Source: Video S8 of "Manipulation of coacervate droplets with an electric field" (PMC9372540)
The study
The authors mix two oppositely charged molecules, the polycation PDDA and ATP, to make liquid coacervate droplets, transfer them to deionised water, and examine how the droplets respond to low DC and AC electric fields. There are no cells or organisms in this system.

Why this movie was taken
To look at droplet chains in an AC field with a DC bias added. The AC field is 8.9 V/cm at 100 kHz; the DC bias is 8.9 V/cm, or -8.9 V/cm for the reverse direction. The field axis is horizontal. Single greyscale panel, apparently confocal fluorescence, with droplets white on black; the dye is not stated for this movie (elsewhere dye-labelled BSA is loaded into droplets). Labels give the field state ("Field OFF", "Field ON" with an arrow from + to -); "OFF" probably refers to the DC bias, but this is not stated. A circle and pointer mark a "Stuck Droplet". The printed clock runs from 0.00 to 61.88 s over 120 frames. Scale bar 20 µm.

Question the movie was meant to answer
What happens to the droplet chains, in position and arrangement, when a DC bias is added to the AC field and its direction is changed?

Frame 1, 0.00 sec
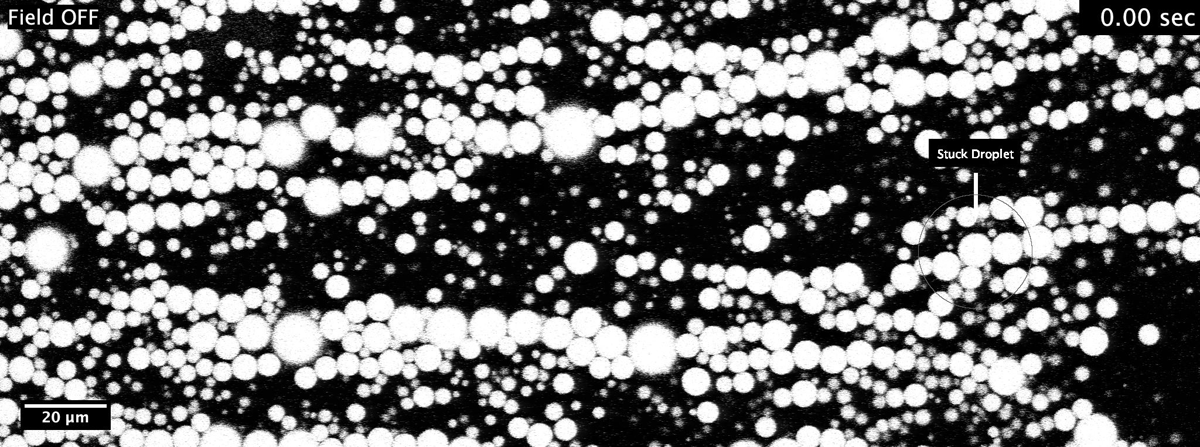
The system is a suspension of PDDA/ATP coacervate droplets in deionised water: each droplet is a dense liquid in which the polycation and the multivalent ATP anion hold each other together, with no membrane and no cell. An AC field polarises such droplets, and their induced dipoles attract end to end and repel side by side, so they line up along the field. At 100 kHz any force on a droplet's net charge reverses too fast to move it far. A DC bias should supply a steady push, so the experiment asks whether chains migrate, which way, and whether they hold together when the bias reverses.

The droplets are already assembled into chains along the field axis, from a few droplets to more than a dozen, some doubled or staggered. This ordering suggests that the AC field is already acting and "OFF" refers only to the DC bias. Droplets from about 1 to 13 µm coexist, with many small ones free between chains. Neighbours touch yet stay round, so they resist coalescence, probably through an interfacial layer formed in deionised water or through surface charge. The marked stuck droplet, probably adhering to the chamber surface, offers a fixed reference. A single frame cannot yet show motion.

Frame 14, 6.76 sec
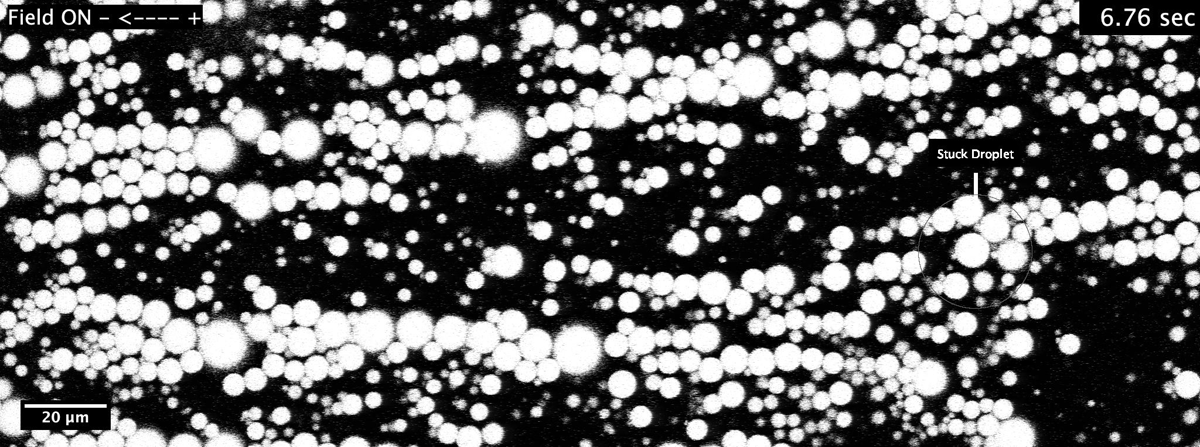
The DC bias sets the whole suspension drifting toward the negative electrode, with most chains intact. Without it, the droplets hold their places; once it comes on, between 3.6 and 4.2 s, they reach nearly 7 µm/s within a second, and free droplets and chains shift a similar 16–18.5 µm by 6.76 s. The direction fits electrophoresis of droplets with net positive charge, probably excess PDDA at the surface. Isolated PDDA/ATP droplets are reported to move at speeds proportional to their size (PMC11053090), yet here the largest, near 6.9 µm/s, barely outrun the smallest, near 6.1. Coupling through chains and shared liquid could level the speeds, or electroosmotic flow could carry everything; this run alone cannot separate these.

Free small droplets become scarcer, at least partly because they gather against the negative-facing side of larger ones, probably as faster large droplets overtake them. The stuck droplet barely moves, ruling out stage drift. Its downstream neighbours pull away, opening a gap, while upstream droplets slide around it: contacts are weaker than its anchorage. Elsewhere chains stay aligned, with some regrouping, which suggests that AC-induced attraction still holds them. No fusion is evident.

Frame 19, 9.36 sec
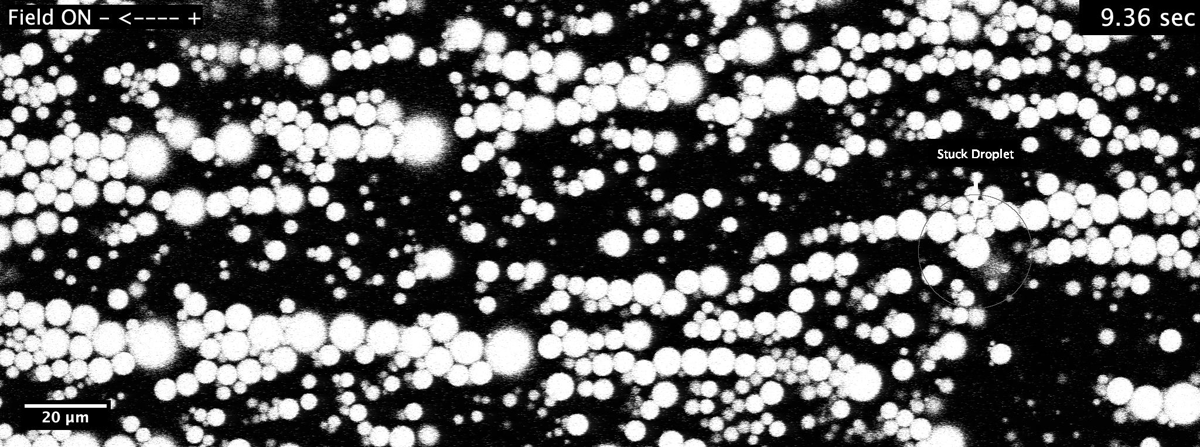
The DC bias keeps the suspension drifting toward the negative electrode, but the drift is already easing: large chain-end droplets, chains and isolated medium droplets all move about 15–17.5 µm in 2.6 s, while the typical speed falls from about 6.5 to 6.1 µm/s. At this scale drag balances the driving force almost at once, so a smooth decline implies a weakening push, perhaps from ions partly screening the bias at the electrodes, or a settling carrier flow. The largest droplets still outpace the smallest by only about a tenth. Most neighbours keep their order in chains and multi-row bundles; similar speeds put little strain on contacts, and the AC dipolar attraction probably supplies the cohesion.

The stuck droplet still holds its place and acts as an obstacle. The droplet against its upstream side shrinks and dims without the stuck droplet visibly growing, so it was probably forced out of the focal plane, above or below, rather than fused. Other droplets pack along one side and slip past as the incoming chain arrives. This crowding rearranges the structure locally, without clear coalescence.

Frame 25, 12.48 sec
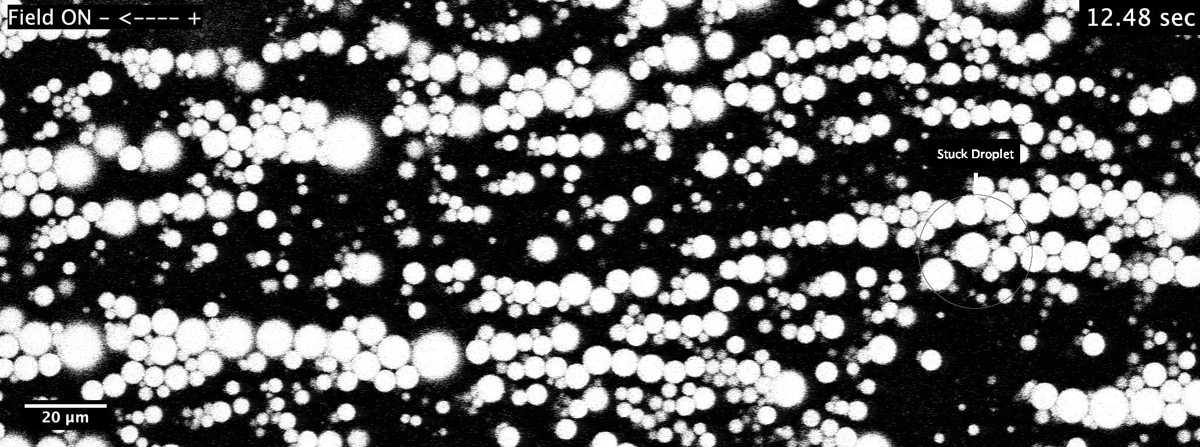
The stuck droplet now acts as a post that other droplets move around. The upstream droplet that dimmed earlier passes around it out of focus, brightens on its downstream side by about 11.4 s, and is a full, separate round droplet by 12.48 s. That supports the earlier displacement reading and argues against fusion. The next chain closes in behind the anchored droplet, while the neighbouring chain slides past. Contact under this load still does not produce coalescence, consistent with an interfacial or charge barrier.

Elsewhere the drift toward the negative electrode continues, with large and medium droplets covering about 17–18 µm in 3.1 s. At 5.5–5.9 µm/s this is slightly slower than before, perhaps because ions accumulating at the electrodes partly screen the DC bias. Chains largely persist, and one slanted string of small droplets between them flattens toward the field axis as it travels, suggesting that AC dipolar forces keep organising droplets during transport.

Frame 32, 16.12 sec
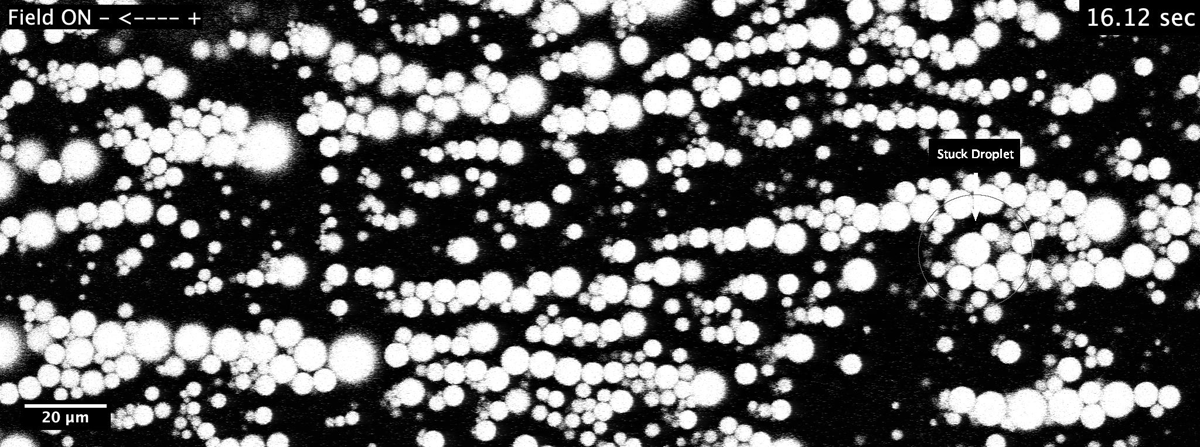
The DC bias continues to carry the suspension toward the negative electrode in even steps, with no abrupt stop or further marked slowing. Large droplets, chains and isolated medium droplets cover about 18.5–20.5 µm in 3.6 s, roughly 5.1–5.7 µm/s. Small droplets and larger neighbours nearly keep their spacing even where they do not touch. Isolated PDDA/ATP droplets are reported to speed up in proportion to size (PMC11053090), so such even transport points to a shared carrier flow, or to hydrodynamic and dipolar coupling in this crowded suspension, on top of electrophoresis. Chain-mates likewise keep their order, with AC dipolar attraction probably holding them.

The stuck droplet now causes a local jam. The incoming chain piles up behind it, bunches into several rows and folds along its flank, while the neighbouring chain slides past at the general drift speed. The droplet that had already passed travels downstream at that same speed, about 19 µm over the interval, leaving the anchor behind. Contact therefore produced neither lasting adhesion nor fusion there, and the crowded droplets also stay round and separate.

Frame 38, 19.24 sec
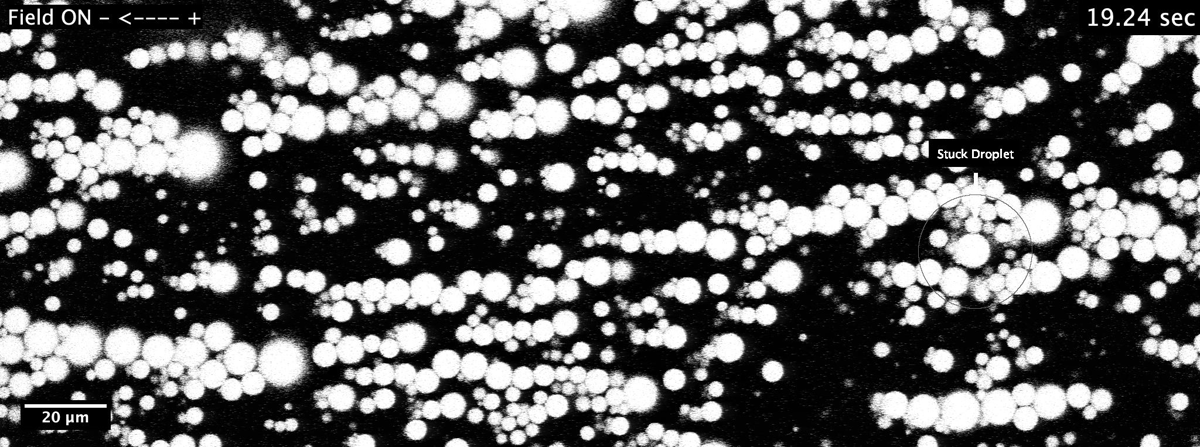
The jam at the stuck droplet loosens as the DC bias drives its crowded chain past in two streams. One stream arches over one flank and the other slides along the opposite flank, with a small droplet rolling across the anchored surface and departing downstream. Another droplet, trapped on the upstream face, dims from about 17.7 s and is gone from focus by 19.2 s, without the stuck droplet visibly growing. This repeats the earlier out-of-plane escape, so passage above or below is more likely than fusion, although the droplet has not yet reappeared.

Away from the obstacle, large droplets and isolated medium ones still travel about 17 µm toward the negative electrode, near 5.5 µm/s, with chains keeping their order. The large droplet just upstream of the jam covers only about 15 µm, and the bundle behind it closes part of the gap. Crowding therefore probably passes resistance back along the chain through contact and squeezed liquid, while the AC dipolar attraction keeps it loosely assembled.

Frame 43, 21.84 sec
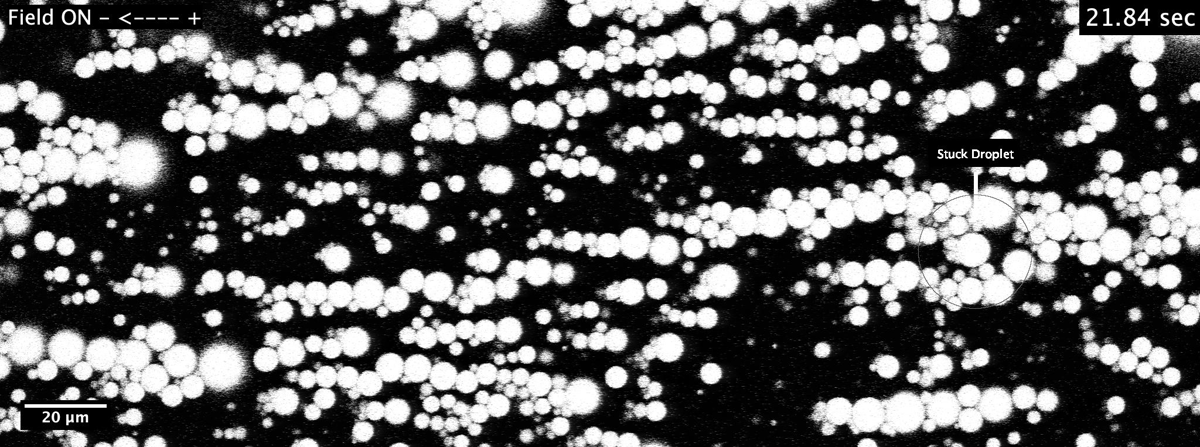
The DC bias keeps the suspension drifting toward the negative electrode: free medium droplets and most chains travel about 13–15 µm in 2.6 s, roughly 5.2–5.7 µm/s. This is close to the preceding speeds, so any extra screening at the electrodes must be weak. Chains mostly keep their order, consistent with continuing AC dipolar attraction.

At the anchored droplet, the large droplet following the split chain is now the slow one. It advances only about 11 µm while swinging onto the flank taken by the arching stream, and the bundle behind, moving about 13 µm, closes the gap and packs against it. The stream on the opposite flank passes at nearly the free drift speed, so the resistance is local, probably from contact and liquid squeezed between droplets. The large droplet comes against the stuck one, but both stay distinct and round. The droplet that left focus earlier cannot be identified downstream, so its escape remains unconfirmed.

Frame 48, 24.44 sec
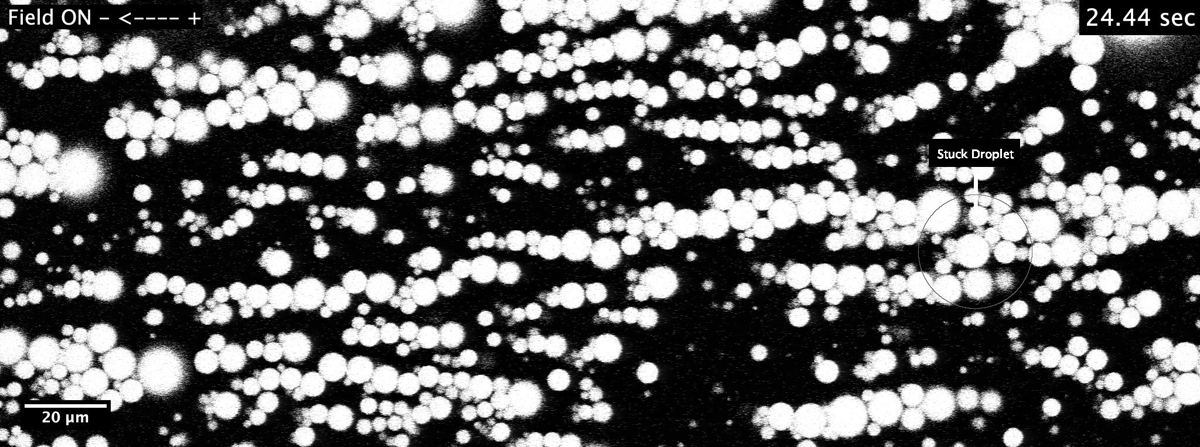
The large droplet that pressed against the anchored one has now been carried past it: it travels about 13 µm in 2.6 s, up from 11 µm, and leaves on the downstream side still round, with the stuck droplet unmoved and not visibly larger. Its slowing was therefore temporary resistance at the obstacle, and close contact again ended in neither fusion nor lasting adhesion.

The resistance now passes to its followers. Droplets directly upstream line up end to end behind the stuck droplet and advance only about 10 µm, while those along one flank, above their axis, keep moving. On the opposite flank, a medium droplet slides round more slowly than the free drift and blurs with its follower, so they probably tilt out of the focal plane.

Away from the jam, the DC bias still moves large and medium droplets about 14–15 µm toward the negative electrode, near 5.3–5.8 µm/s. Chains stay ordered, so transport and AC alignment continue together.

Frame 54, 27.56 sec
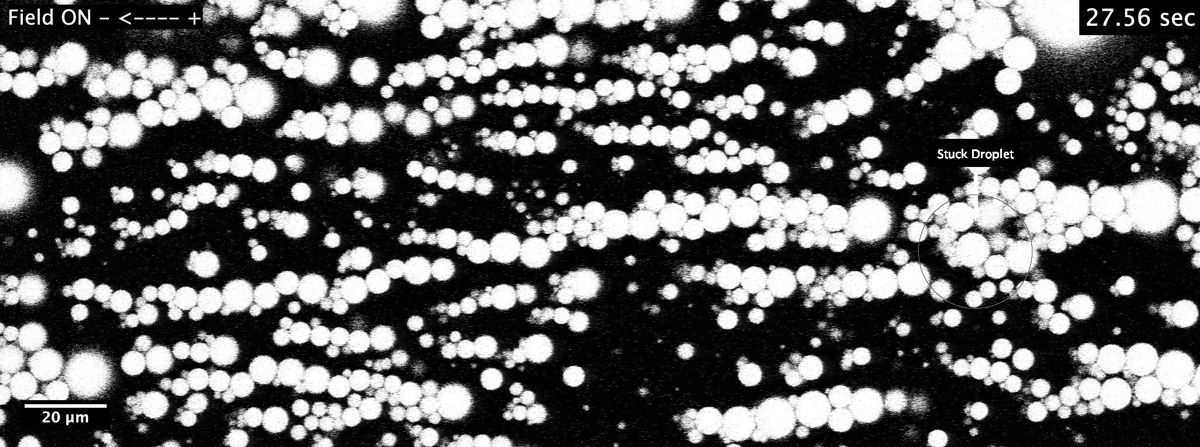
The DC bias now splits the chain at the anchored droplet. The large droplet that has just passed resumes the general drift, carrying its chain about 17 µm in 3.1 s (roughly 5.5 µm/s). The followers lag behind it, and a dark gap opens downstream of the stuck droplet. Dipolar attraction and any adhesion at this contact are evidently too weak to drag the followers along against the obstruction, although the released chain stays assembled.

Droplets directly upstream creep forward at about 3–4 µm/s, bunch up and slip past both flanks. A large one slows and dims from about 27 s while its neighbours stay sharp, so it is probably being squeezed out of the focal plane rather than fusing; the medium droplet that had blurred on the opposite flank is sharp and round again by then. Small droplets cling to the anchor's negative-facing side while the stream passes. Since the anchor cannot overtake them, some local attraction there, or shelter in its lee, must help hold them. It neither moves nor visibly grows. A very large droplet arriving upstream is slower than the free drift, near 4.5 µm/s, as resistance passes back through the crowd.

Elsewhere, chains stay aligned and drift at about 5.3–5.9 µm/s.

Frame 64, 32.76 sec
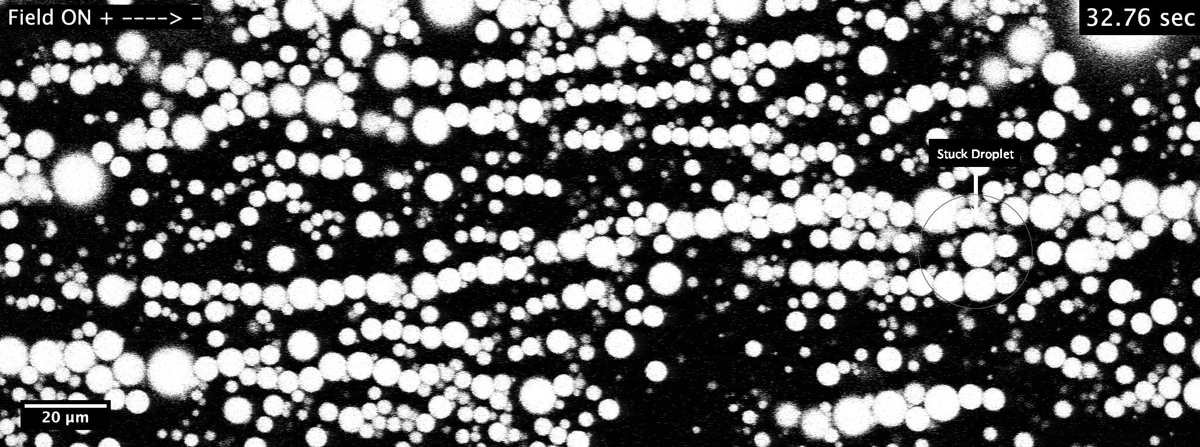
Reversing the DC bias reverses the drift, so the suspension again heads toward the negative electrode. The old drift falters between 28.1 and 28.6 s, and droplets already move the new way by 29.1 s. The start is stepped: about 3.7 µm/s, then only 2.4 µm/s until 30.7 s, then a jump to a peak near 8 µm/s by 31.7 s, easing to about 7.6. Inertia is far too small to cause this, and a bulk flow would readjust smoothly, so the applied bias probably passed through a lower setting first. The faster peak could reflect relief of earlier ionic screening. Electrophoresis and electroosmosis would both reverse, so they remain unseparated.

As the bias lapses, clusters of small droplets come away from the formerly leading sides of larger ones, and the visible small droplets about double within 1.5 s. They had been held there reversibly, and partly hidden, rather than fused.

The anchored droplet shifts by only about 1–1.5 µm, while the jam unpacks away from it. The large droplet that had dimmed is full and round by 31.2 s, which supports out-of-plane displacement over fusion. The released chain returns along the opposite side, closing the gap. Most chains reverse intact, so AC alignment persists, though some bundles loosen.

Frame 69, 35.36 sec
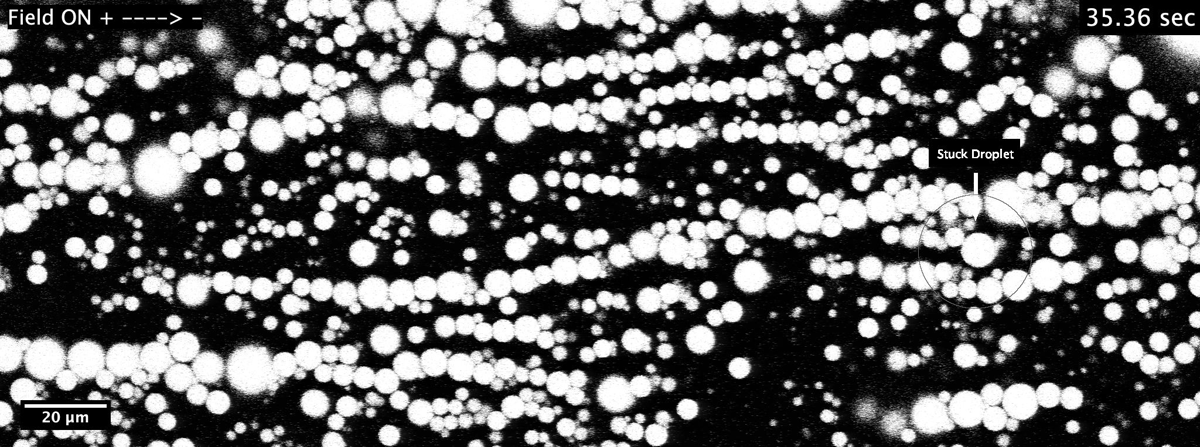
The reversed DC bias now drives transport toward the negative electrode at full strength, though the drift is already easing: large droplets, chain members and free small or medium droplets travel about 17–20 µm in 2.6 s, while the typical speed falls from about 7.4 to 6.8 µm/s. The smooth decline repeats what followed the first switch-on and fits renewed ionic screening or a settling flow. The larger droplets run slightly ahead of the small ones, and free small droplets thin out again. Chains and bundles keep their order, consistent with AC dipolar attraction persisting in either direction of travel.

The anchored droplet holds still, and its downstream neighbour now detaches. That neighbour leaves slowly, at about 2–3 µm/s, then accelerates to about 6–7 µm/s as the gap widens. Liquid must seep into the thinning contact zone, and end-to-end dipolar attraction probably adds a brief pull, but the bias overcomes both. Droplets along both flanks pass slightly slower than the free drift, near 6–6.5 µm/s, and one flank's stream bends inward behind the anchor, while small droplets gather on its new upstream side. A large droplet on the other flank blurs with its neighbours, probably overlapping in depth; fusion there cannot be judged.

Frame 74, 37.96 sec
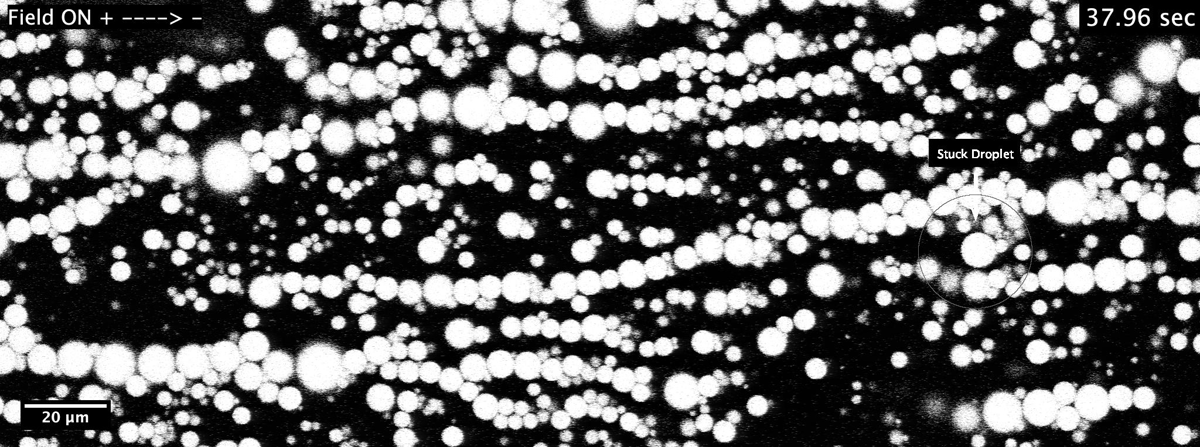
The reversed DC bias still pushes the suspension toward the negative electrode, and the drift keeps weakening. Large droplets, chains and free small or medium droplets travel about 15.5–18 µm in 2.6 s, with the typical speed falling from 6.8 to 6.2 µm/s. The steady decline fits ions gradually screening the bias again, though a slowly adjusting carrier flow could also explain it. Chains and bundles keep their order throughout.

The anchored droplet stays put and again diverts its neighbours. On one flank, large droplets that had followed a bent path past it straighten into a nearly axial row as they leave, probably realigned by AC dipolar attraction. On the other, small droplets that had gathered upstream squeeze between the anchor and the passing chain, some blurring as they shift in depth. One or two small droplets now cling to its negative-facing side, opposite to where they clung before the reversal, so the DC bias probably selects that side. The large droplet whose fusion could not be judged now stands out from its followers, with small neighbours still visible beside it, so overlap in depth is more likely.

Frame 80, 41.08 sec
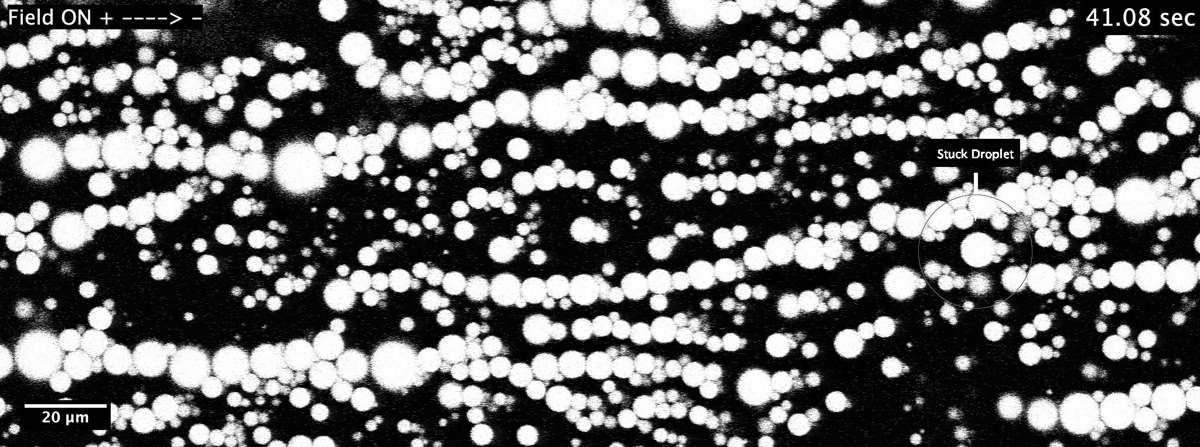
The drift toward the negative electrode eases further and nearly levels off by about 40 s. Large droplets, chain members and free droplets travel about 17–19 µm in 3.1 s, the typical speed falling from about 6.1 to 5.5 µm/s. The first bias direction settled at about the same speed after its faster start. A repeated decline to a similar plateau fits a balance between the driving field and partial ionic screening, though carrier flow settling down remains possible.

Chains keep their order: the very large droplet carries the medium droplets packed against its leading side with almost no rearrangement. A nearby cluster of small droplets loosens instead, perhaps because dipolar forces are weak between small droplets and repulsive between those side by side.

The anchored droplet has not moved, and most of the small droplets crowding it have cleared. The row on one flank moves away downstream, while a dim, probably out-of-plane follower lags beneath the anchor. The opposite chain still arches past at about 5 µm/s, without visible fusion.

